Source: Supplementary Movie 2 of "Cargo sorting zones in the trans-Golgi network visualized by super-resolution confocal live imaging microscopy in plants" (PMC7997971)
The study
The authors use a fast, high-resolution spinning-disk confocal system (SCLIM) on living Arabidopsis thaliana roots to examine where proteins that handle cargo sit on the trans-Golgi network (TGN), the compartment that sorts proteins leaving the Golgi, and how they behave over time.

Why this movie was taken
It follows three tagged proteins at once in an epidermal cell of the root elongation zone of a 7-day-old transgenic seedling; no drug treatment is mentioned. Cyan is iRFP-SYP61, a SNARE used as the TGN marker. Magenta is AP1M2-mRFP, a subunit of adaptor complex AP-1. Yellow is AP4M-GFP, a subunit of adaptor complex AP-4. Adaptor complexes pack cargo into forming transport vesicles. Single panel: each frame is a deconvolved 3D reconstruction of a z-stack about 2–3 µm deep, with x/y axes drawn at lower left. There are 8 frames, 6.4 s apart, from 0 to 44.8 s on the printed clock. Scale bar 1 µm.

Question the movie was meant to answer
How do the AP-1, AP-4 and SYP61 signals move and change relative to one another over time?

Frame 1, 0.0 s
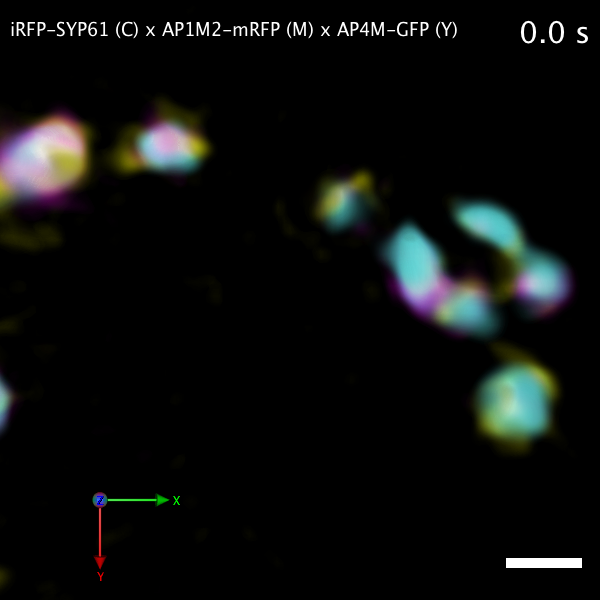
In this root epidermal cell, trans-Golgi network (TGN) compartments are sorting cargo, and their adaptors already differ from one compartment to the next. Plant cells contain many separate TGN bodies, some attached to Golgi stacks and others free in the cytoplasm. SYP61, a membrane-anchored SNARE, marks the compartment itself, while AP-1 and AP-4 are recruited from the cytosol to select cargo for budding carriers. In other work, AP-1 acts with clathrin in traffic to the plasma membrane and vacuole, whereas AP-4 has been linked to vacuolar sorting. The movie asks whether the two adaptors share membrane, hold separate zones, or replace each other over time.

At this moment, SYP61 fills bodies up to about 1 µm across. The lone round TGN below the cluster carries AP-4 in patches along its rim and almost no AP-1. In the cluster, AP-1 concentrates at the ends and edges of some elongated bodies, with AP-4 in smaller, partly separate patches. The two TGNs farthest from the cluster carry all three proteins, with AP-4 also protruding at their sides. This mosaic could reflect fixed zones, different TGN types or different ages of one type; a single time point cannot distinguish these.

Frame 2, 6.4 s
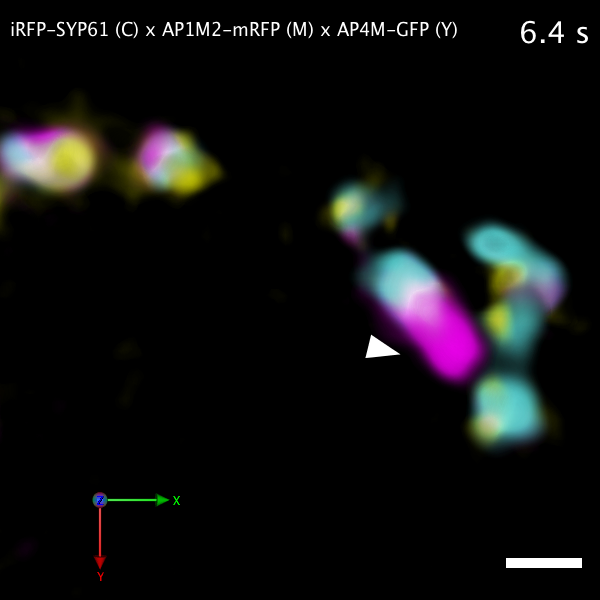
The elongated TGN in the cluster has developed a strongly polarised AP-1 domain. Where AP-1 only edged this body's lower end before, it now fills about a micrometre, while SYP61 keeps the opposite end and the two overlap only in between. SYP61 is therefore nearly absent from the most AP-1-rich part, as if a coated, carrier-forming region were excluding the SNARE or beginning to leave the parent membrane. Adaptors can load from the cytosol within seconds, so rapid recruitment is plausible, but an AP-1-rich structure could also have moved in from another depth and docked here.

AP-4 has not joined this domain. It sits as compact spots on neighbouring SYP61 bodies, and on the two distant TGNs AP-1 and AP-4 now occupy largely different sides, which favours separate zones on one compartment over simple mixing. The cluster has also rearranged, with faint SYP61 between it and the formerly lone TGN, so matching its smaller bodies across the interval is uncertain.

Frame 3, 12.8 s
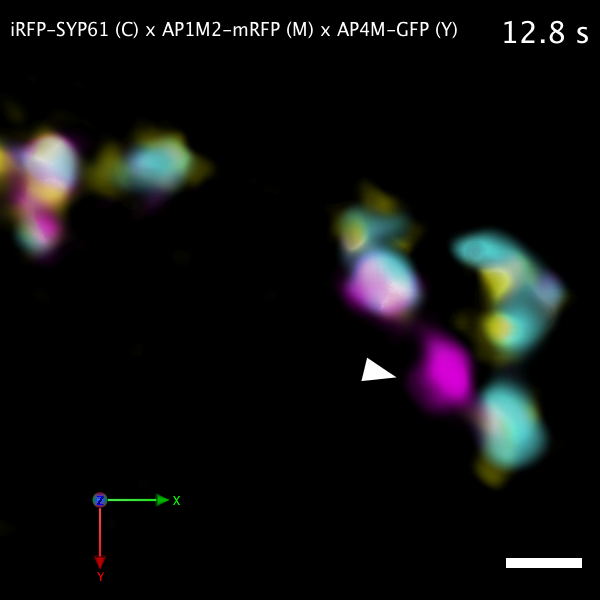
The AP-1 domain is separating from its TGN. The polarised body has resolved into a SYP61-positive part and an AP-1 structure almost free of SYP61, their centres now about 1.5 µm apart with only a faint AP-1 trace between them. This strengthens the idea of a departing, SNARE-poor carrier region, though two overlapping bodies drifting apart would look similar. At nearly 1 µm, even allowing for blur, the structure is far bigger than one clathrin-coated vesicle; it is probably a TGN fragment or a vesicle cluster.

The SYP61 part still carries AP-1 over much of its surface, so the separation did not strip the adaptor from it. The detached structure lies right against the lower TGN, where weak AP-1 appears on the facing edge, perhaps as a contact.

AP-4 stays out of the AP-1 structure and persists as spots on the inner faces of the neighbouring SYP61 bodies, suggesting zones that last several seconds. The farthest TGN now bears a lobe rich in AP-1 that also holds SYP61 and borders AP-4, perhaps a second zone forming or a small body coming into view. The distant TGN nearer the cluster has lost most of its AP-1 and less of its AP-4, so the two adaptors can change independently.

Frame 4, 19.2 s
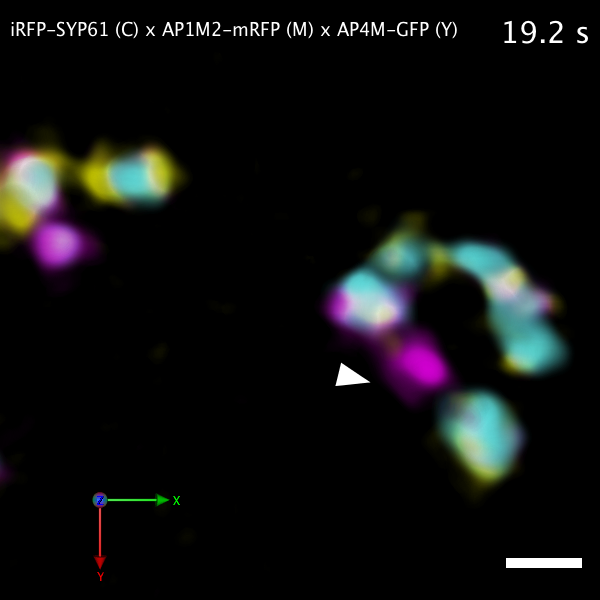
The AP-1 structure has stalled beside its apparent parent TGN instead of travelling away. It stays almost free of SYP61, but their centres have closed from about 1.5 to 1.1 µm and dim AP-1 again bridges them, so the earlier separation may have been incomplete, perhaps with a tether remaining. AP-1 is now a compact core with a fainter skirt, suggesting the coated membrane is condensing or turning. The gap to the lower TGN has widened slightly, which weakens my suggestion of a contact there.

The parent keeps AP-1 at its far edge and shows a small AP-4 spot facing the detached structure, so one TGN can hold both adaptors in different places. At the distant pair, the AP-1-rich lobe now stands as a separate body, brighter in AP-1, still with some SYP61 but clear of AP-4, while the neighbouring TGN has stronger AP-4 on both sides of its SYP61 core. This body too sits apart from AP-4, but unlike the structure in the cluster it has not shed SYP61. AP-4 spots on the cluster's inner faces have faded or shifted, so those zones are less stable than I suggested, unless the bodies rotated.

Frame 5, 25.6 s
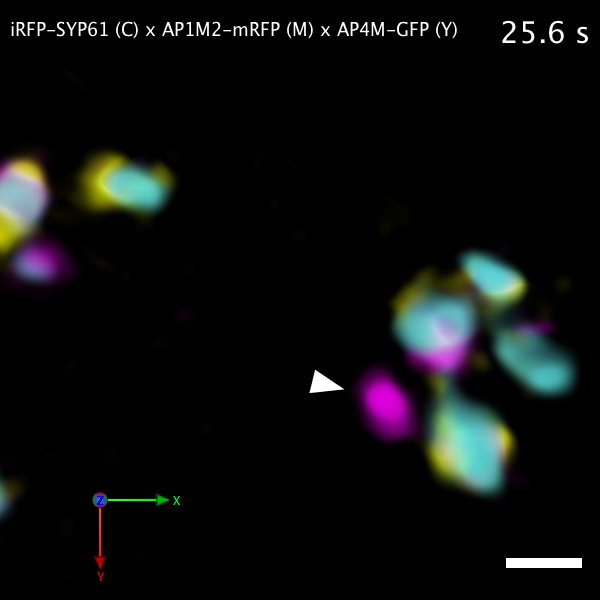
The AP-1 structure is now fully resolved from its apparent parent TGN: the dim AP-1 bridge is gone, a dark gap of about 0.4 µm separates them, and no SYP61 is detectable in it. Much of the rearrangement is the parent's own, because it shifted about 0.8 µm while the structure moved about 0.7 µm a different way. They have slid past each other and their centres are still about 1.1 µm apart, so the structure is separate but has not yet travelled away. The tether I proposed has broken, or was only overlap between neighbours. The structure keeps its compact AP-1 core, so its coat has not been visibly shed, and about 0.1 µm/s suggests local drift.

The likely parent, now rounder and perhaps overlapping the small body beside it, carries an AP-1 cap on its lower face and faint AP-4 on the opposite side. This cap lies only about 0.3 µm from where the structure sat before, so it may be AP-1 left behind there; new loading or rotation would also fit, but AP-1 in the cluster as a whole has not risen. The lower TGN extends a thin process bearing SYP61 and AP-4 toward this cap, while AP-4 flanks its body. At the distant pair, SYP61 and AP-1 now sit on opposite sides of the AP-1-rich body, again favouring zones.

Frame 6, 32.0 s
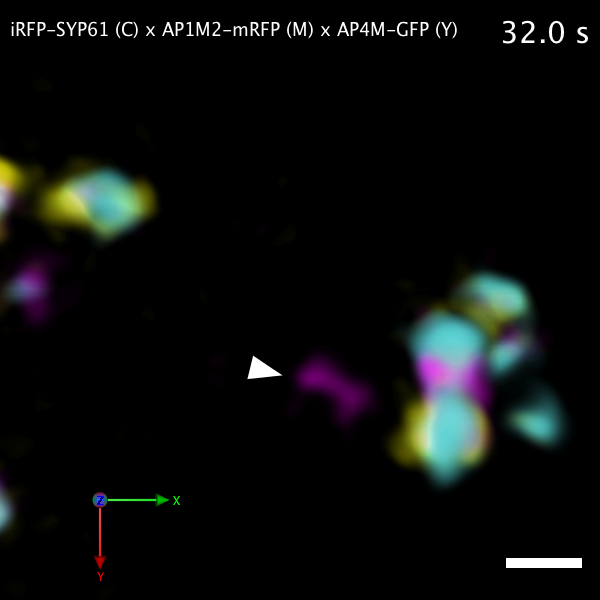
The detached AP-1 structure has dimmed and stretched as it drifts farther from its likely parent TGN. Its AP-1 signal has dropped by about 60%, and the compact core has become a thin, two-lobed band just over 1 µm long, still without detectable SYP61. It has moved about another 0.7 µm and now lies about 1.6 µm from the parent, the first clear gain in distance since it resolved. Partial coat loss, division into smaller carriers, or deformation as it is pulled would fit, as would partial exit from the imaged depth; one time point cannot choose. Bleaching alone is unlikely, because AP-1 in the cluster remains bright.

The parent's AP-1 cap has become two lobes in a zone almost bridging to the lower TGN, which has closed from about 1.6 to 1.1 µm between centres. AP-1 outside the detached structure has risen modestly, which fits renewed recruitment, although rotation remains possible. AP-4 stays on the lower TGN's flanks, largely outside that zone, so the adaptors remain segregated even where two TGNs meet. Whether their membranes touch or fuse is unresolved.

The elongated neighbour now appears as two SYP61 pieces, with AP-1 on the upper one, suggesting division or rearrangement.

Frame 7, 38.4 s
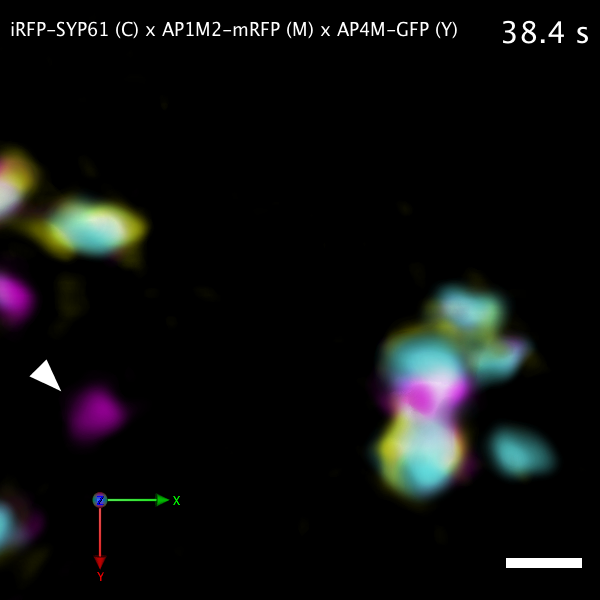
The detached AP-1 structure appears to have switched from local drift to a fast run. If the arrowed body is the same one, which a 6.4 s gap leaves likely but unproven, it covered about 3 µm, averaging roughly 0.5 µm/s, and now lies over 4 µm from its apparent parent TGN. A body arriving from another depth would look the same. The other AP-1-rich body remains near the distant pair, so it is not simply that one moved. Neighbouring TGNs shifted only about 0.4 µm, so this is not uniform cytoplasmic flow; motor transport is probable. In Arabidopsis roots, vesicles outside the ER are a major cargo of myosin XI-K (PMC3432474), but neither motor nor track is labelled here. The structure is compact again, with clear AP-1 and no detectable SYP61 or AP-4. The two-lobed band was therefore probably not complete break-up, yet AP-1 is only about half its level before the band appeared, so partial coat or membrane loss remains possible.

The parent and lower TGN stay about 1.1 µm apart and shift together, suggesting a physical link. AP-1 remains concentrated at their junction, now overlapping SYP61 more and spreading into the lower TGN's near half. AP-4 holds that TGN's flanks and faintly rims the parent's far side, so the zones persist with some overlap at their borders.

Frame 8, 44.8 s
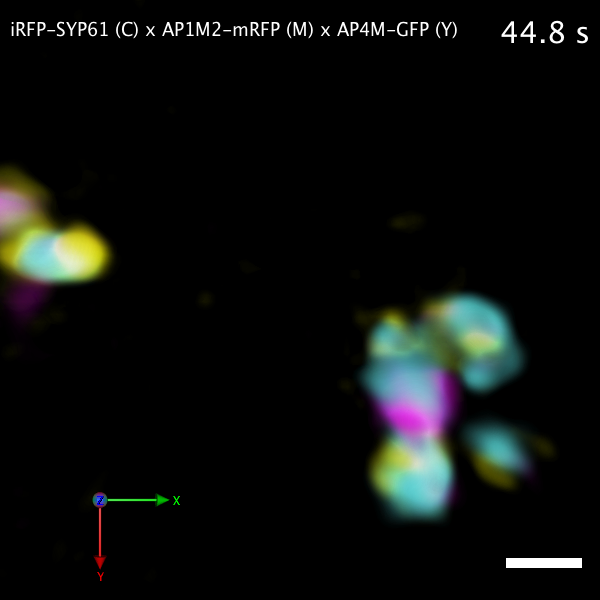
The detached AP-1 structure is no longer detectable, so its fate is unresolved. At its previous speed it could easily have left the field or imaged depth; coat loss would look the same, though AP-1 persists on the cluster, arguing against general bleaching. The faint AP-1 patch beneath the distant TGN is more likely the other AP-1 body seen there before, but identity is uncertain.

The likely parent TGN keeps a strong AP-1 domain on its lower face and one side, partly overlapping SYP61. It resembles the stage before the first separation, suggesting repeated carrier formation, but no second release from it is seen. The lower TGN stays attached or closely apposed, with AP-4 mainly on one flank.

AP-4 is now concentrated at one end of the nearer distant TGN, probably through recruitment or rotation. In the cluster, the upper of the two SYP61 pieces has come together with the body above it as one curved shape around AP-4. The lower piece remains isolated, about 1 µm away, with AP-4 now at its edge, so the split has lasted about 13 s and division or lasting separation remains plausible. Over 45 s, the adaptors keep largely separate, shifting zones, and only AP-1-rich bodies appeared to part from TGNs.

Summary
The TGN is the membrane, marked here by SYP61, on which AP-1 and AP-4 assemble from the cytosol to select cargo for carriers. At 0.0 s, AP-1 edged an elongated TGN in the cluster, while AP-4 lay in patches on that cluster and around a lone TGN below. By 6.4 s, AP-1 in the cluster had tripled, filling a micrometre-wide domain at one end of the elongated body, with little SYP61. By 12.8 s this had resolved into an almost SYP61-free structure. It lingered nearby at 19.2 s and was separate at 25.6 s, though the parent had moved as much as it had and the two were still about 1.1 µm apart. It was stretched and about 60% dimmer at 32.0 s. By 38.4 s it had probably run about 3 µm, and at 44.8 s it was undetectable, its fate unknown. Meanwhile the likely parent TGN carried an AP-1 cap from 25.6 s, which persisted where it met the lower TGN. A second AP-1-rich body stood apart from the farthest TGN by 19.2 s, keeping SYP61 until at least 32.0 s. AP-4 kept mainly to other faces, and no AP-4 structure was seen to leave.

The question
The movie answers this partly. AP-1 and AP-4 mostly occupy different zones around SYP61 membrane, and these zones shift within seconds (clearest at 25.6, 32.0 and 44.8 s), although all three signals overlap on some bodies at 0.0 s. This fits the proposed secretory zone with AP-1 and vacuolar zone with AP-4 on one plant TGN (PMC9402974), but no cargo is labelled here. AP-1 and SYP61 appear first on the same body and then part: an AP-1 structure separates (6.4–25.6 s) and moves away without detectable SYP61 or AP-4 (32.0–38.4 s). AP-4 stays beside SYP61 while its patches move or change strength. One long departure, 6.4 s gaps and rotating, crowded bodies leave true budding, the structure's identity at 25.6 and 38.4 s and the order of recruitment unproven.

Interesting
First, the departing structure kept AP-1 for at least 19 s after first resolving at 12.8 s, and probably 26 s. It could be a coated TGN fragment or vesicle cluster, perhaps a Golgi-independent TGN, which the AP-1 and clathrin zone is thought to mature into (PMC9402974). I am fairly sure of the persistence to 32.0 s, less of its nature. Its AP-1 was roughly halved by 38.4 s, so gradual uncoating is possible. Imaging clathrin, a Golgi marker and a cargo at sub-second intervals, plus correlative electron microscopy, would test this.

Second, AP-1 sat at the junction of two TGNs that stayed close and shifted together from 32.0 to 44.8 s. This could mean a tether, fusion or a shared carrier-forming zone. The association is clear, membrane contact uncertain. Photoactivating a membrane marker in one TGN would test continuity.

Third, the likely parent held a strong AP-1 domain again, which could mean that one TGN makes such carriers repeatedly. A companion movie of SYP61 and clathrin supports the idea: bodies that become clathrin-rich part more than once from what looks like the same TGN, the first two about 70 s apart, and vanish abruptly. For this TGN my confidence is low, because the cap at 25.6 s could be AP-1 left behind or exposed by rotation, and no second release was seen. Longer, faster volumetric tracking, with photobleaching of AP-1 to measure new recruitment, would separate these.

